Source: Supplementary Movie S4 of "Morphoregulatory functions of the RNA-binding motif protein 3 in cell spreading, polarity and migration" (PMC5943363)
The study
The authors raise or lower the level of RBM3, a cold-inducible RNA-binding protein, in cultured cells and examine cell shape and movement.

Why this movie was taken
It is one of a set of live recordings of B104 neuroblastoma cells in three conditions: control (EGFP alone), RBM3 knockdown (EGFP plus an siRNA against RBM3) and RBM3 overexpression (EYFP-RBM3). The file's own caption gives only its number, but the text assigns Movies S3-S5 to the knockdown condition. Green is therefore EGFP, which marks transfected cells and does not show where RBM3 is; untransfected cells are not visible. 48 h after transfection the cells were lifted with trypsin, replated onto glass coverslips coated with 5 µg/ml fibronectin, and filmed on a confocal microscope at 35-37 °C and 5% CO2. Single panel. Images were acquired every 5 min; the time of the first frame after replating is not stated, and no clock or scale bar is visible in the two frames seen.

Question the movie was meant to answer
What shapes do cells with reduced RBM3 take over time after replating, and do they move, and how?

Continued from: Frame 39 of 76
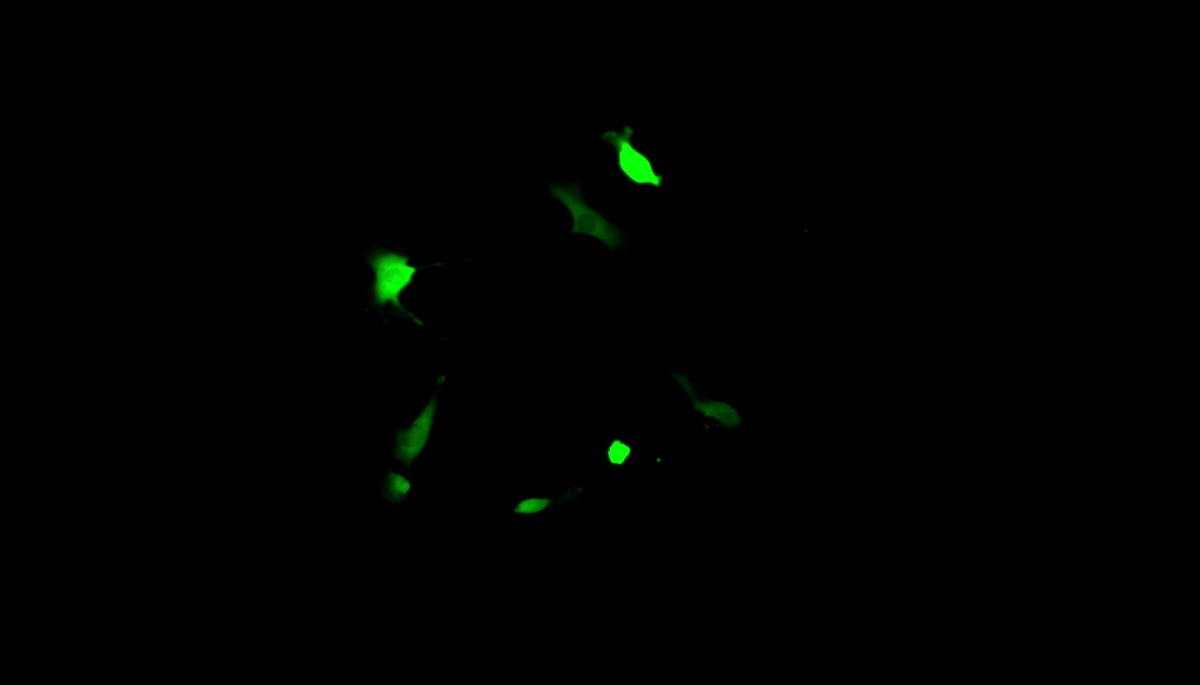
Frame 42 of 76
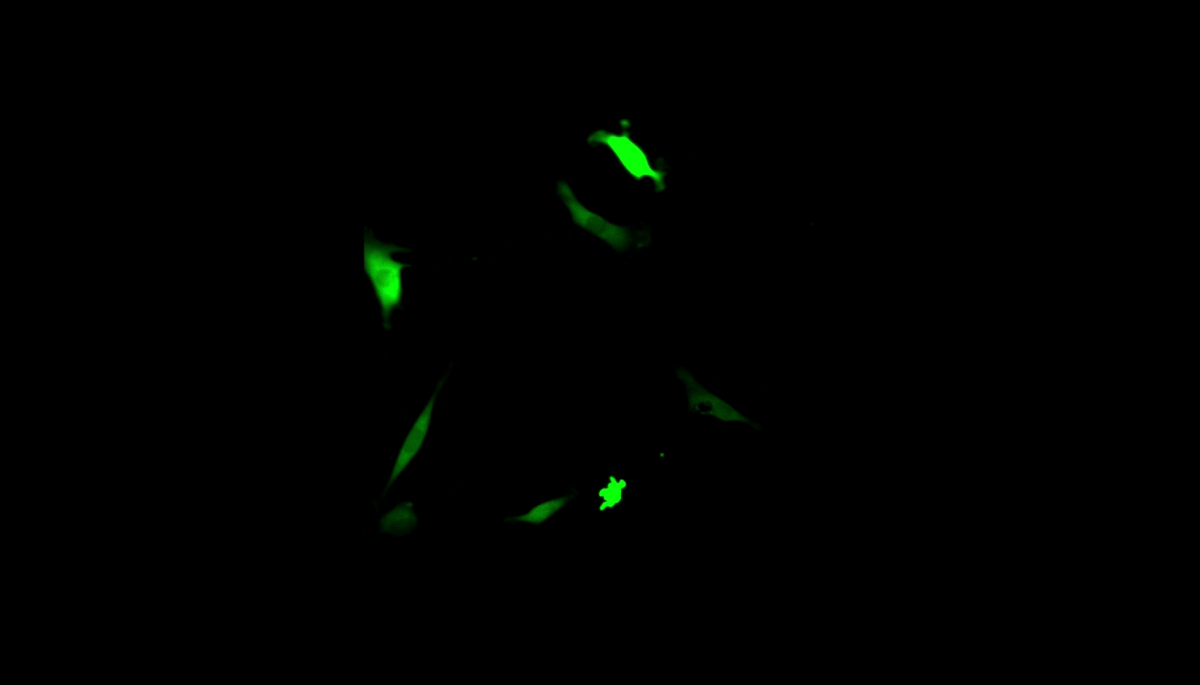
The bright elongated cell keeps travelling the same way, releasing its old attachments one by one. Its beaded thread broke up within 5 minutes; a new downward process appeared before the anchored arm withdrew, so traction probably passed to fresh adhesions. Its broad upper front is now leaving the field.

The flattened cell is becoming polarised: its side corner retracted, its upper end narrowed, and a thin ragged sheet grew at the other end as the nucleus shifted slightly that way. The long spindle mainly stretched in place. Within 5 minutes its lower end abutted the small cell, which was then briefly compact and bright; over the next 10 minutes the small cell moved about a body width away and dimmed, consistent with flattening. That makes contact repulsion plausible again, though one encounter cannot exclude coincidence.

The right-hand cell grew a new opposite tail and has closed its cytoplasm around the dark round spot it had ringed before, now enclosed in its body as a sharp hole. Uptake of a small unlabelled object is the simplest reading, though none is seen directly.

The bright lower cell jumped over one body width in 5 minutes, then only reshuffled its lobes; a nearby fleck barely moved, but it may be stuck down, so drift remains possible.

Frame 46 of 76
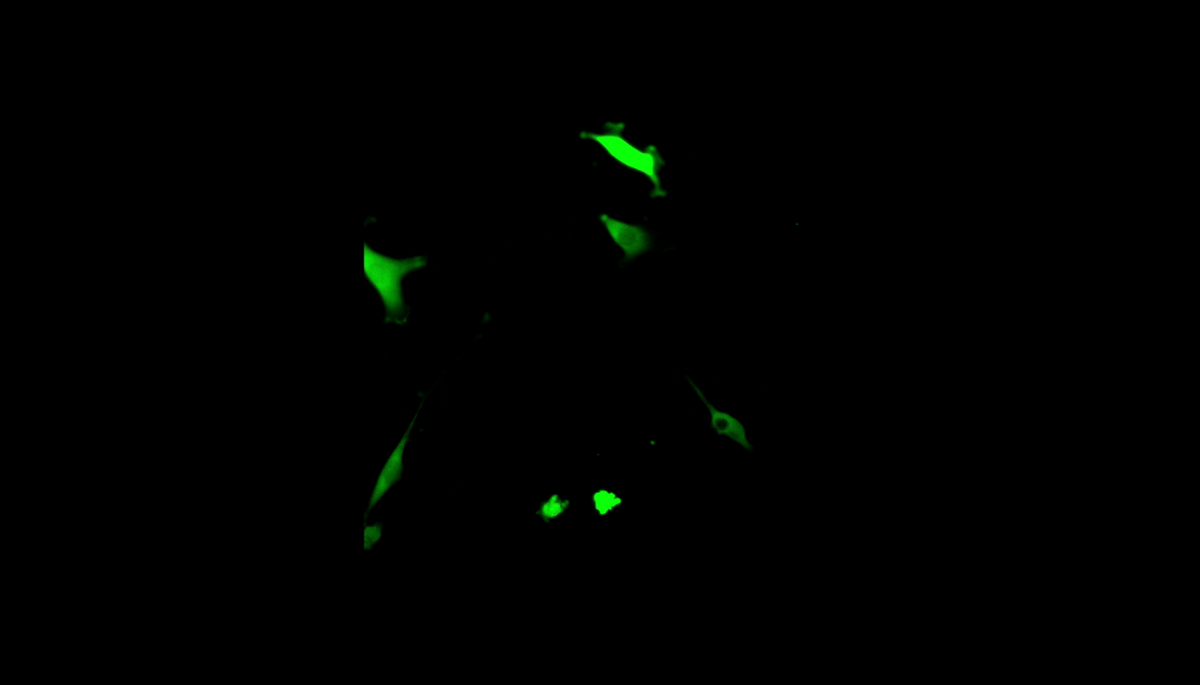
The flattened cell now completes the migration step its polarity predicted. Its narrow upper end thinned to a tail while the nucleus shifted toward the ragged sheet; within the last 5 minutes the tail collapsed to a short club and the body thickened, as expected when rear adhesions yield to myosin tension. The right-hand cell likewise moved toward its newer tail, drawing the old end thin. Its dark hole travelled with the body, so whatever had lain in one place is now being carried, which favours engulfed material over a gap above something stuck to the glass.

The lowest spindle reversed its spreading: both ends withdrew over about 10 minutes, leaving a small, bright, knobbly body that has barely moved since. Contractile blebbing after adhesion loss, mitotic rounding or early death are possible; no division is visible.

The long spindle's upper tip advanced while its body slid the opposite way, stretching their link to a faint thread; its lower end again touches the small cell at the field edge, with no recoil so far. The bright elongated cell pulled back its upper front and extended a side arm, so its persistence has weakened.

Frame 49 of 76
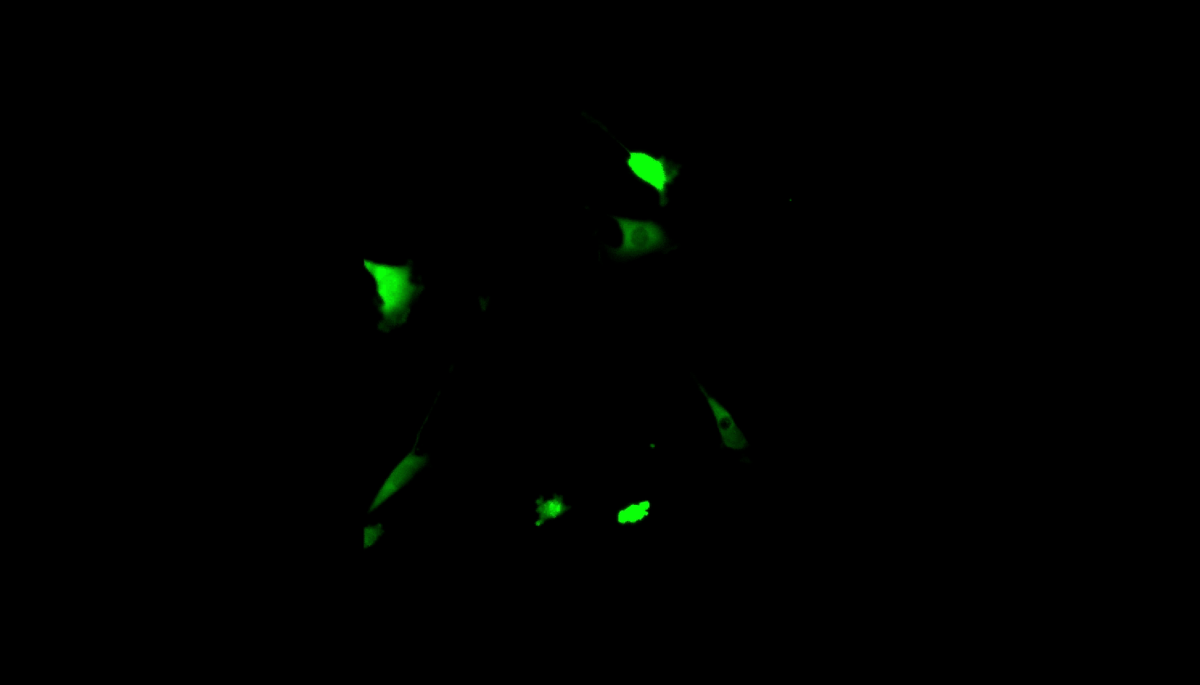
Tail retraction is turning polarity into movement in the uppermost cell. It held both ends until about 10 minutes ago; then its far end collapsed into a faint thread and the body, thicker and brighter, shifted about half its length toward a ragged sheet. Rear adhesions probably yielded to myosin tension while the lamellipodium held.

The bright elongated cell has reversed: its side arm withdrew, a ragged sheet spread from its lower end, and its former front now trails as a tapered corner. No labelled cell touches it, so this suggests a front that is easily replaced, although an untransfected neighbour would not be visible.

The flattened cell's clubbed tail merged into a concave rear as its nucleus moved forward. The right-hand cell blunted its lower end, but its hole barely moved, so this is reshaping. The long spindle drew cytoplasm out of its thread while the distant tip crept on.

The lowest spindle stays put, still knobbly, making mitotic rounding less likely. The bright lower cell jumped away from it, mostly within 5 minutes, without a consistent leading lobe.

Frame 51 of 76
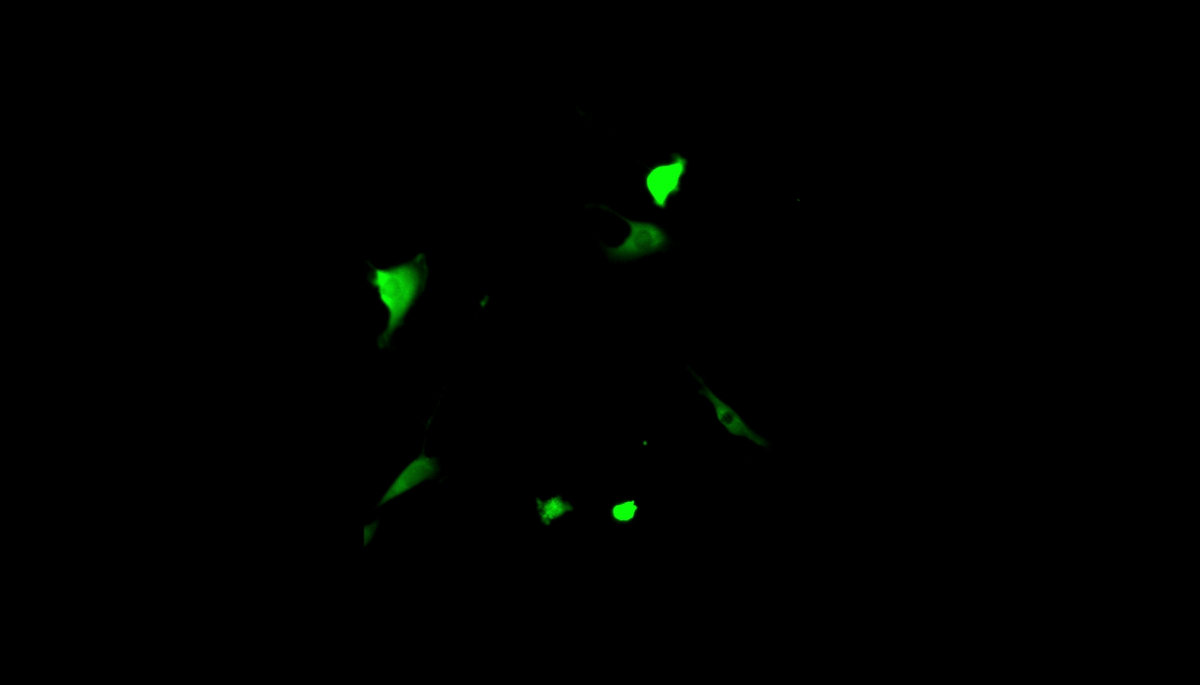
The bright elongated cell is again choosing a new front. The ragged lower end I took for its leading edge narrowed into an arm, while within 5 minutes a thin sheet opened along its upper and inward-facing side, then drew into a pointed corner. Its old corner at the field edge thinned to a thread as the body shifted inward, so competing Rac-driven protrusions probably steer it more than one lasting front.

The uppermost cell kept moving onto its sheet, its body compact and its rear thread now barely visible. The flattened cell's nucleus barely advanced while its rear corner grew a long arm toward a faint speck already there, perhaps cytoplasm refilling a retraction fibre.

The right-hand cell briefly widened its blunt end, then tapered it into a second process. The long spindle's body shifted inward, its rear following, while its distant tip became brighter and more compact.

The bright lower cell rounded smoothly, then re-formed small lobes; the nearby fleck shifted similarly, modestly favouring drift. The knobbly cell stays put.

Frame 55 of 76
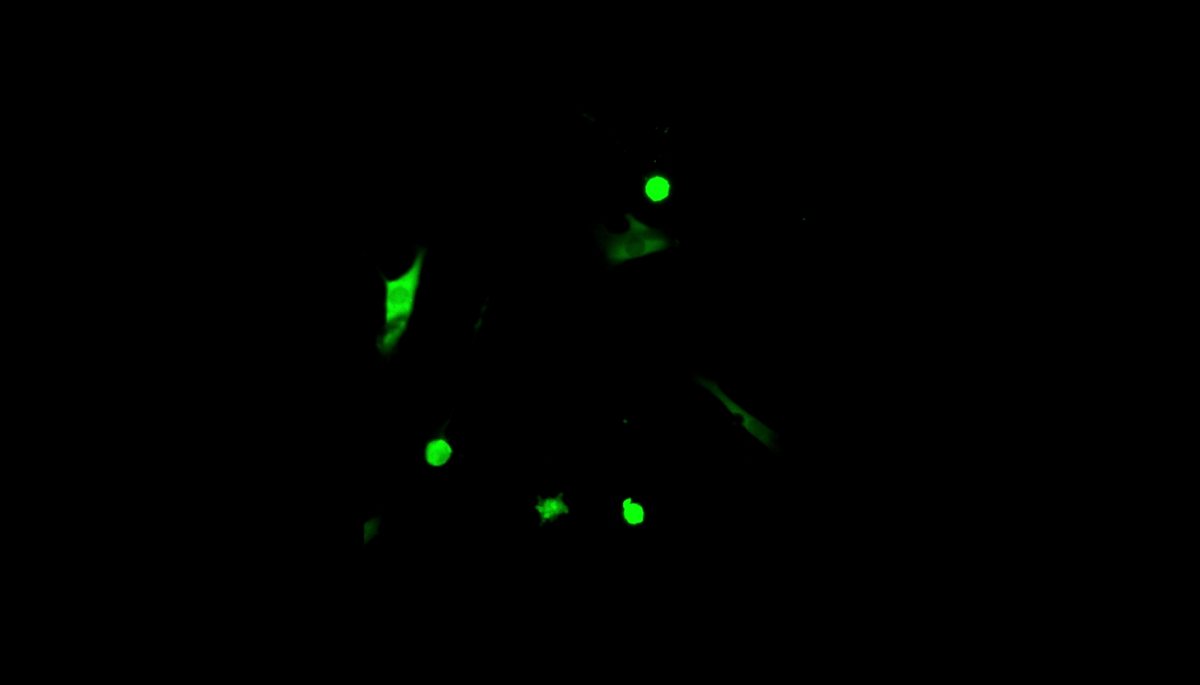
Two attached cells have abruptly rounded up. The uppermost cell lost its corners within the first 5 minutes and has stayed a smooth sphere, with specks of retraction fibre left behind. The long spindle did the same in the last 5 minutes, its lower end pulling in toward the upper end, where a thread persists; its distant tip had already drawn out into beads along that link. Smooth spheres with residual fibres suggest mitotic rounding, in which cortical actomyosin tightens as adhesions disassemble, but general contraction or early death could look similar. No division is visible.

The bright elongated cell kept its ragged lower sheet, developed a concave rear, then withdrew one rear corner as its nucleus shifted downward, so that end leads again. The flattened cell held its long arm until the last 5 minutes, then shortened it to a stub, while a dim sheet grew out along its former rear margin.

The right-hand cell's hole now opens at its edge, so if it holds an object, cytoplasm is wrapped around it loosely and the object is not sealed deep inside. The bright lower cell and the fleck moved in different directions, weakening drift; the knobbly cell stays put.

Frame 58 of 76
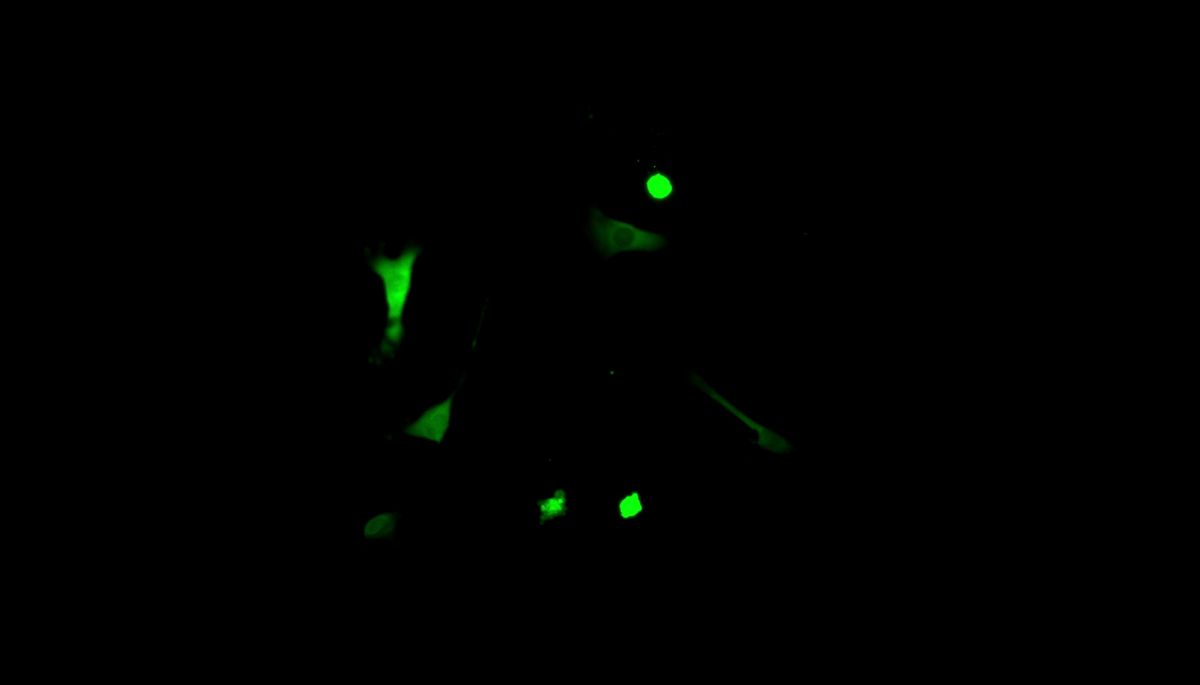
The long spindle has re-spread, so its rounding was a brief contraction and my mitotic reading was wrong for this cell. Within 5 minutes it went from sphere to triangle, opening a thin sheet on one side, probably by Rac-driven actin assembly. It dimmed as it flattened, then withdrew its lower corner as its body moved up toward the thread, which suggests the retained fibre gave traction and direction. The uppermost cell has stayed round throughout without dividing, so mitosis remains possible only there.

Two cells have switched ends. In the bright elongated cell an upper corner extended and widened into a two-armed front, while the lower sheet narrowed into a pinched, knobbly process. The flattened cell absorbed its stub and reversed: the dim sheet on its former rear broadened, its nucleus followed, and its old leading end became the tapered rear. It is now retracing the path it took earlier. The right-hand cell's body slid outward and drew its other process thin; its notch travelled along, so it belongs to the cell or something the cell carries. The bright lower cell only reshuffled its lobes.

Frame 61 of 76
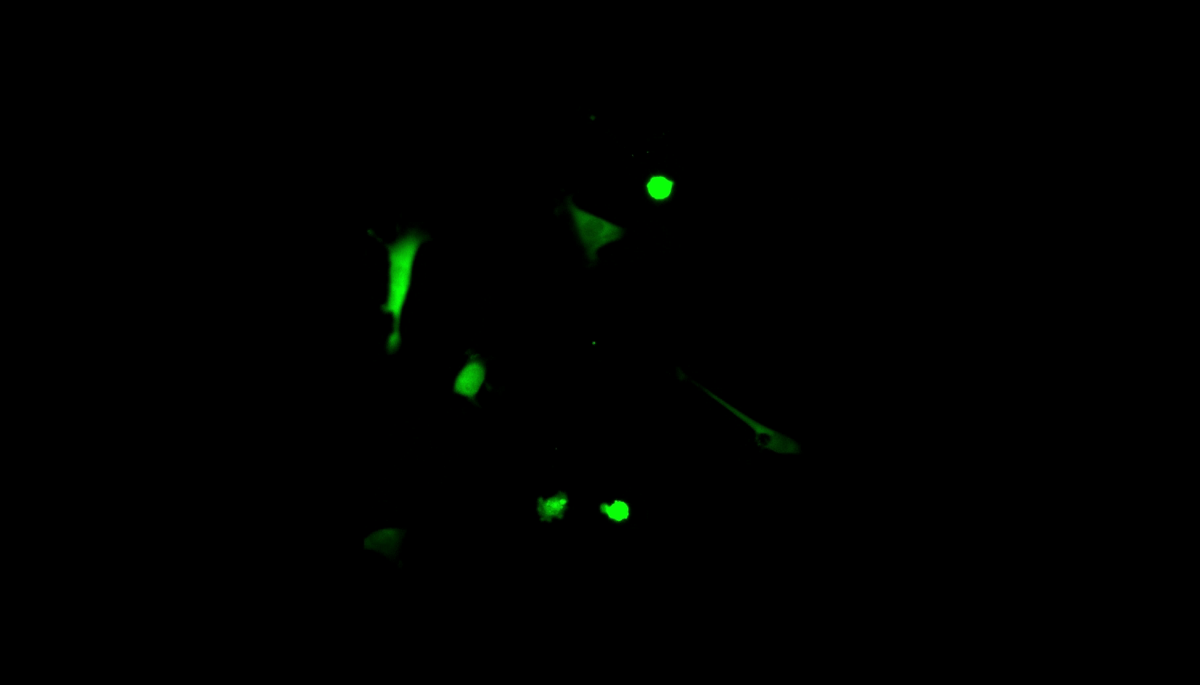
The long spindle and the flattened cell each complete the same cycle: a front advances first, then a held rear lets go. The spindle extended a widening tip for about 10 minutes, then collapsed within the last 5 minutes into a thick, brighter body near that tip, leaving faint retraction fibres. Its upper thread disappeared before most of this advance, so I overrated that thread as its source of traction; new adhesions at the tip probably carried the load. The flattened cell's rear thinned to a point, then retracted as its nucleus moved toward the leading corner and another corner opened.

The bright elongated cell resolved its two-armed front: one arm thinned to a thread while the other widened into a ragged sheet, and its rear became a clubbed tail. This fits competition between protrusions. The right-hand cell's notch is again ringed by cytoplasm, perhaps wrapping an unlabelled object.

The uppermost cell gained only a slight corner and has not divided. The bright lower cell shifted toward its knobbly neighbour, still unspread.

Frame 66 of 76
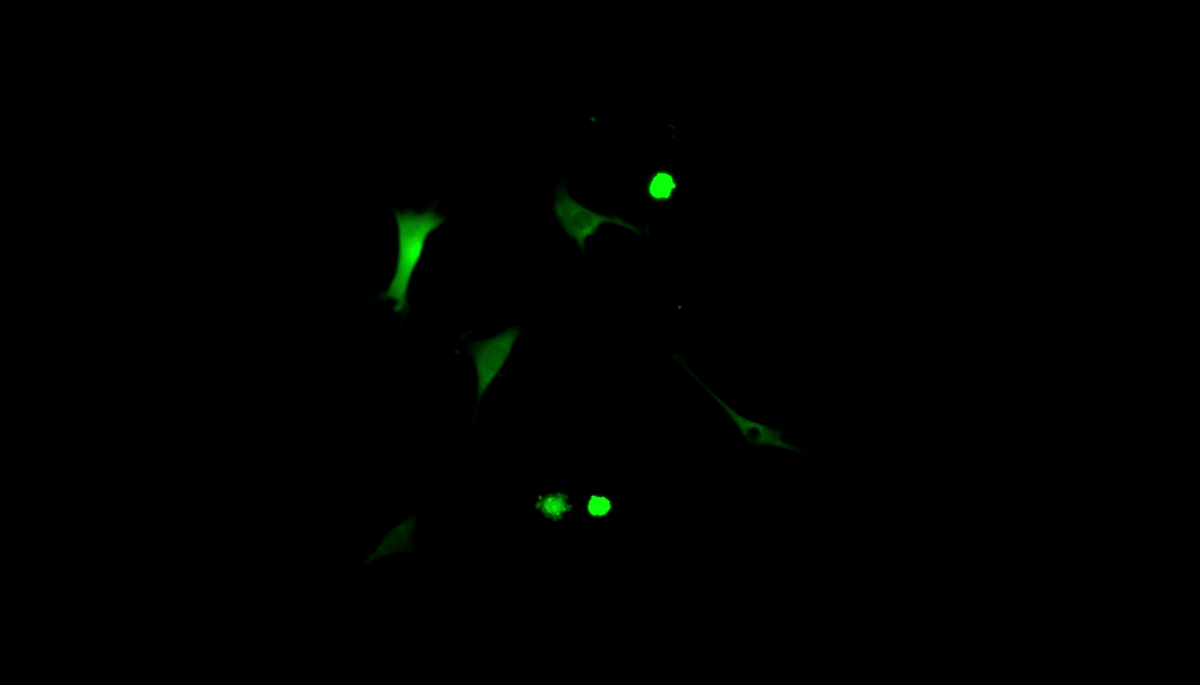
The long spindle shows how quickly this machinery can be reset: within 5 minutes its compact body re-spread into several corners and dimmed as it flattened. It then kept one broad front and drew the opposite end into a clubbed tail and finally a thread, as the body advanced. This fits several Rac-driven protrusions starting together, with one winning as myosin tension pulls in the others.

The bright elongated cell kept its direction for once: its clubbed tail retracted within 10 minutes, then its front widened into a two-cornered sheet. The flattened cell's nucleus moved away from a corner that was lengthening into a thin arm, so its body and arm are parting. The right-hand cell's hole moved with the body as its blunt end tapered, again favouring something it carries.

The uppermost cell, round for roughly 70 minutes, briefly put out small blebs without dividing, making normal mitosis less likely. The bright lower cell moved about two-thirds of its width, opposite to the steadily moving fleck, weakening shared drift; its lobes still do not consistently lead.

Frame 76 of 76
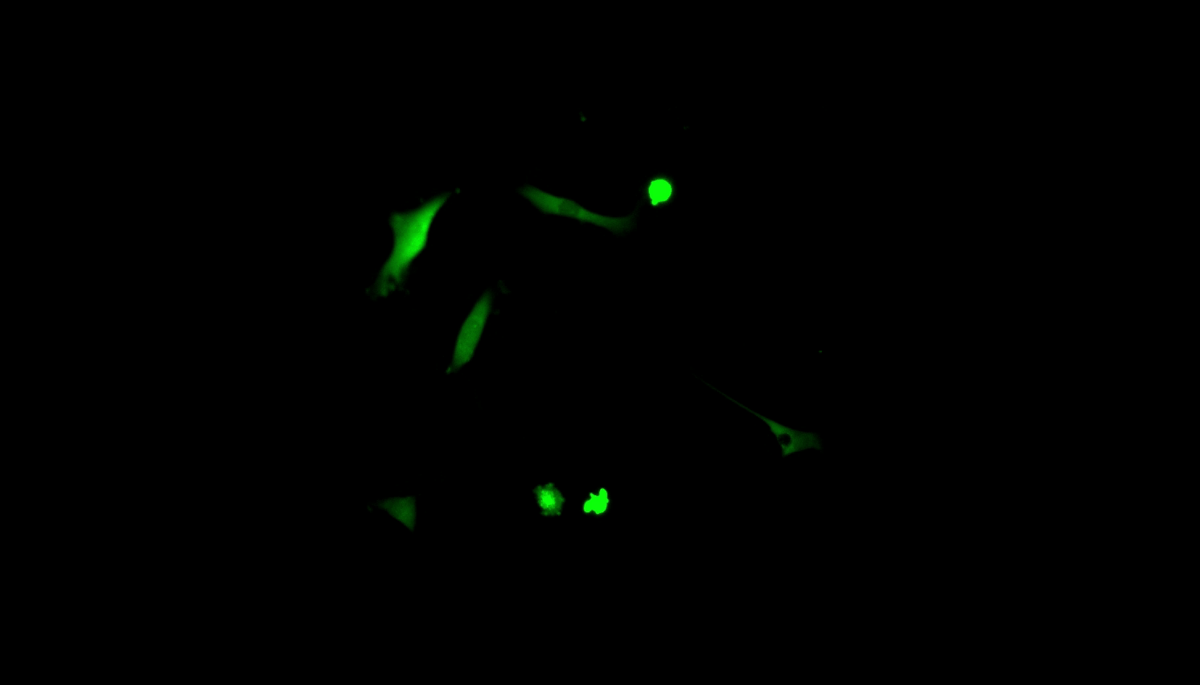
The attached cells end the movie still able to move, but differ in how long they keep a front. The right-hand cell is the most persistent: its tapered leading end opened into a sheet about 25 minutes in, and the body advanced with its hole while the tail thinned to a thread without releasing. The long spindle instead turned, losing its leading corner before a new tip extended upward and the body narrowed behind it. The flattened cell collapsed its arm within 10 minutes as its body moved on by about one nuclear diameter, then rebuilt a broad process on the same side with its nucleus nearly still; in the last frame a thin strand from that process reaches the round uppermost cell. The small lower-left cell contracted and jumped about a body length in 5 minutes, then re-spread. The bright elongated cell lost its direction again, its ends competing in place.

The uppermost cell has now been round for about two hours with small blebs and no division, making normal mitosis unlikely. The bright lower cell cycles lobes without travelling, so blebbing alone does not move it. Spindles, multi-armed cells and an unspread lobed cell also occur in the presumed control movie, so these shapes alone cannot be assigned to low RBM3.

